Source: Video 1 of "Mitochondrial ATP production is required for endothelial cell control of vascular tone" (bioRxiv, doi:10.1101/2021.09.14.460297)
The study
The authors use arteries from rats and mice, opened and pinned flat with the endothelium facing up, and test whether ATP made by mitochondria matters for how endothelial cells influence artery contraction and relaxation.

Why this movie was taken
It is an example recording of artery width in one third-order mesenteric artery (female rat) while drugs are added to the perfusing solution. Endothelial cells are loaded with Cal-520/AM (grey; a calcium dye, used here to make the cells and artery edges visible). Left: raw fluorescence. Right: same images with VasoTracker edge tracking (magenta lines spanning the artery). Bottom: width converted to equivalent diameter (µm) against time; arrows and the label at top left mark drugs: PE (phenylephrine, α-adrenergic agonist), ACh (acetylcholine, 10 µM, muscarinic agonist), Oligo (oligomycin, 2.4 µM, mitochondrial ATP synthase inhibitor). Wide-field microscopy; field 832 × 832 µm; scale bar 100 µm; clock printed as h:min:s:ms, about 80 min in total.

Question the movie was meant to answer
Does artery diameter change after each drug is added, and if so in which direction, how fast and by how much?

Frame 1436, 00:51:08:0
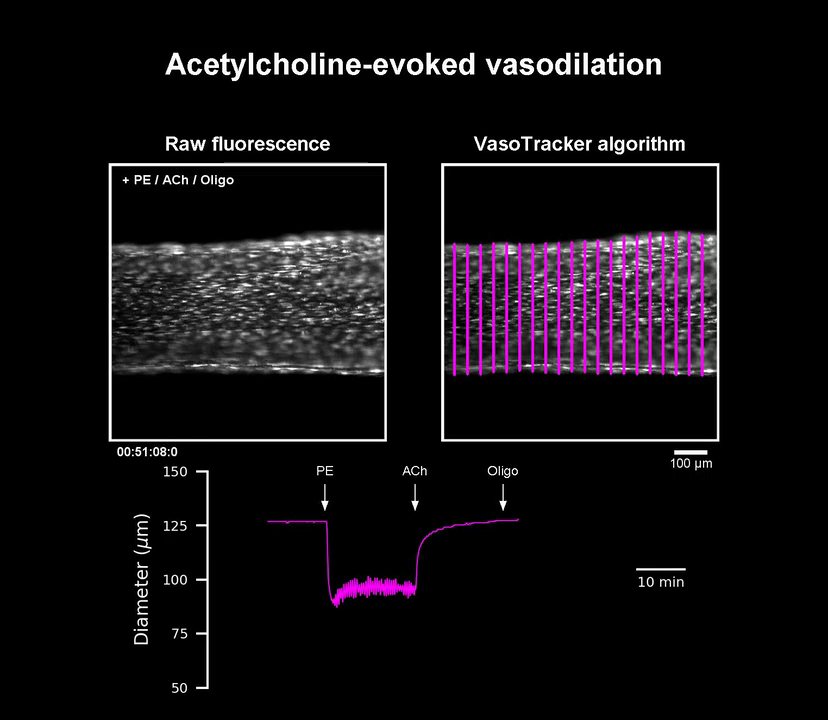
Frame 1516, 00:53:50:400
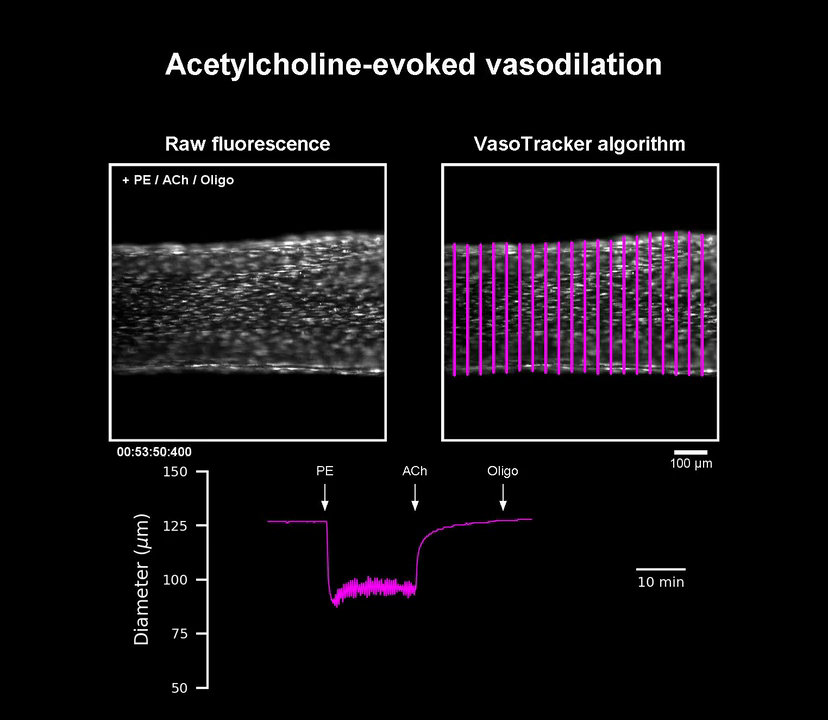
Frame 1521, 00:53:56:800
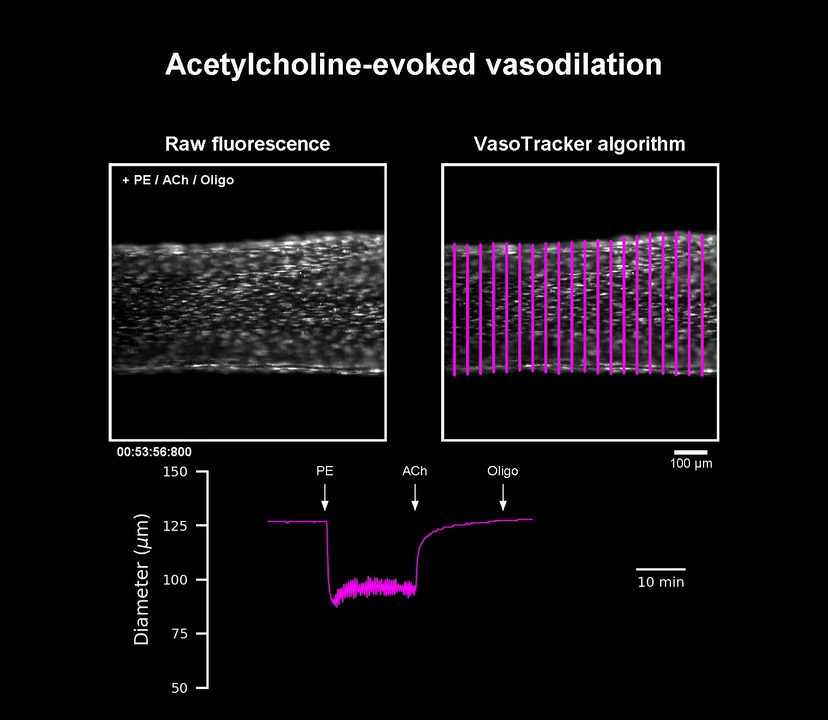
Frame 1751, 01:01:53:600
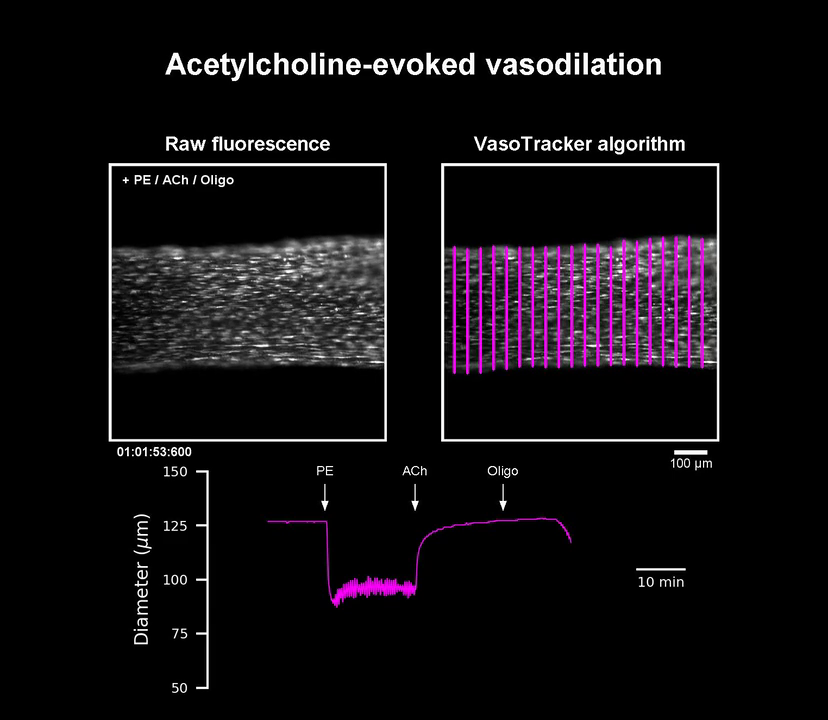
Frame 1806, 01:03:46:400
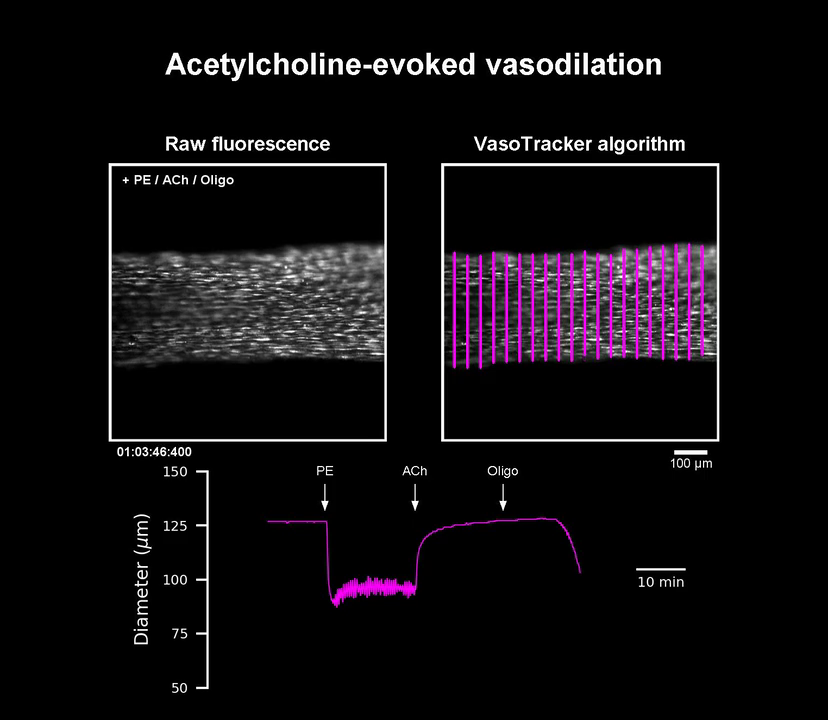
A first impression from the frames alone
An established acetylcholine dilation is fully reversed by oligomycin, after about 11 minutes of apparent normality. Seen: with PE and ACh still marked, diameter stays at 127-128 µm from the oligomycin mark (about 48 min) until shortly before 59 min. It then falls smoothly to 83-84 µm by about 70 min and stays there. Before oligomycin the dilation had lasted 18 min without fading. Inference: maintaining ACh relaxation depends on mitochondrial ATP, and PE contraction does not, because the muscle can still shorten strongly. The long latency followed by complete loss suggests a buffered reserve or a threshold.

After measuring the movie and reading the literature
Blocking mitochondrial ATP cancels acetylcholine's artery widening
In this one artery, which acetylcholine had fully widened, blocking mitochondrial ATP production was followed by strong narrowing, as the authors report, but the movie and the figure disagree by about 7.5 minutes on when the drug was added, so the 11-minute delay cannot be relied on.

What cannot be tested comes first: the movie has no vehicle arm and no record of drug arrival, and it shows one artery.

In that artery, acetylcholine's widening was lost after the mitochondrial ATP synthase inhibitor was added. The trace falls from about 128 to about 83 µm, starting near 58.8 min and half complete near 63.3 min. Edges measured independently in the raw image agree. The artery ends about 13 µm narrower than with phenylephrine alone, and vasomotion does not return. 'Fully reversed' is an understatement.

This is the paper's headline result. The Video 1 legend describes it with the overshoot, and Figure 1D plots this recording. The paper gives n=5 per sex, nitroprusside at the constricted plateau, rotenone, preincubation and a TRPV4 agonist. The nearest paper, its journal version PMC9909368, adds ATP, ouabain, glucose, ROS and viability tests. Together these favour an endothelial site. I found no vehicle control for a held dilation; one artery was fading before oligomycin; nitroprusside recovery here is slow.

The 'eleven minutes of apparent normality' is not secure. The movie arrow comes 18 min after acetylcholine; the figure's shading starts about 25.4 min after it, leaving about 3 min. The other intervals agree, so one mark is wrong or means something different. Other example arteries show about 4 to 9 min. No reserve or threshold can be inferred.

One side finding is worth recording, cautiously. Cal-520 is a calcium dye, and cell-sized spots flicker more in acetylcholine than at rest. Around 52 min this weakens: 149 of 173 spots are lower, 61 at least halved, against 82 and 2 in the preceding control window. That is some 6 to 7 min before narrowing. It survives regression for motion and focus, a dimming sham and sharpness matching (0.040 against 0.022). But the sharpest per-spot drop comes at 52.66 min, just after a refocus at 52.5; blurring alone reproduces part of it; the flicker weakens and does not stop; and under the figure's timing it would precede the drug. I withdraw any claim that it came before the refocus. Video 4 separately shows lower acetylcholine responses after oligomycin, F/F0 1.445 against 1.006, which supports the mechanism but not the order.

Verdict: the main result is real and already in the source paper; its long-latency inference is unsupported; the mismatch of drug marks should be resolved from the original records; calcium-before-narrowing is a lead from one artery.

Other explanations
(1) Direct action on muscle as main cause: about 10%. For: overshoot below PE alone, slow SNP recovery. Against: SNP and GSK1016790A relax; no contraction at rest; removal of endothelial braking predicts the same overshoot. (2) ACh dilation fading with time: about 5%. For: no vehicle control, fading in Fig 4A. Against: diameter still rising slightly up to the fall; first ACh exposure in Fig 1D held about 26 min or more without fading; similar fall after rotenone. (3) Tracking or display artefact: under 1%. (4) Much of the 11-min delay is marking or delivery, not biology: about 55%. For: Fig 1D gives 3 min, and the journal text's 'within 10 min' fits the figure (PE level crossed about 9 min after its shading, 16.6 after the movie arrow). Against: the flicker step at about 52 min would then come before the drug. (5) The flicker step is focus, compression or perfusion disturbance, not calcium: about 40%. For: coincides within about 30 s with a refocus; blur sham gives part of it. Against: sharpness-matched comparison, regression, unchanged at the earlier refocus.

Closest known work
Nearest, opened (passages): PMC9909368, the journal version of this preprint. Same finding and recording; says reversal 'within 10 min'. Left as new: only the drug-mark mismatch and a tentative order of flicker loss and narrowing in 1 artery. Opened (oligomycin passages): PMC6341391, same group, mitochondrial ATP supports endothelial IP3-evoked calcium in intact arteries and oligomycin does not change store content; those passages do not measure artery width. Not opened, abstracts only: PMC6891240 (H2O2 depolarises mitochondria and inhibits ACh-evoked endothelial calcium), PMC7418934 (endothelial NO and PE vasomotion in rat mesenteric artery). The preprint cites earlier mitochondrial-inhibitor studies of endothelial vasodilator responses (refs 71-75), not opened.

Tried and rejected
Tracker artefact: rejected by independent edges. Spliced or repeated frames: 1 near-identical pair of 567. Saturation: none in 4 sampled smoothed frames. Flicker as lateral motion: mean shifts mostly under 0.02 px, regression leaves it. Flicker as dimming: sham fails. Drug front crossing the field: not seen, column medians 52.0-52.4 min. My earlier claim that the step precedes the refocus: withdrawn after a check. Diameter repeat in other movies: none records diameter.

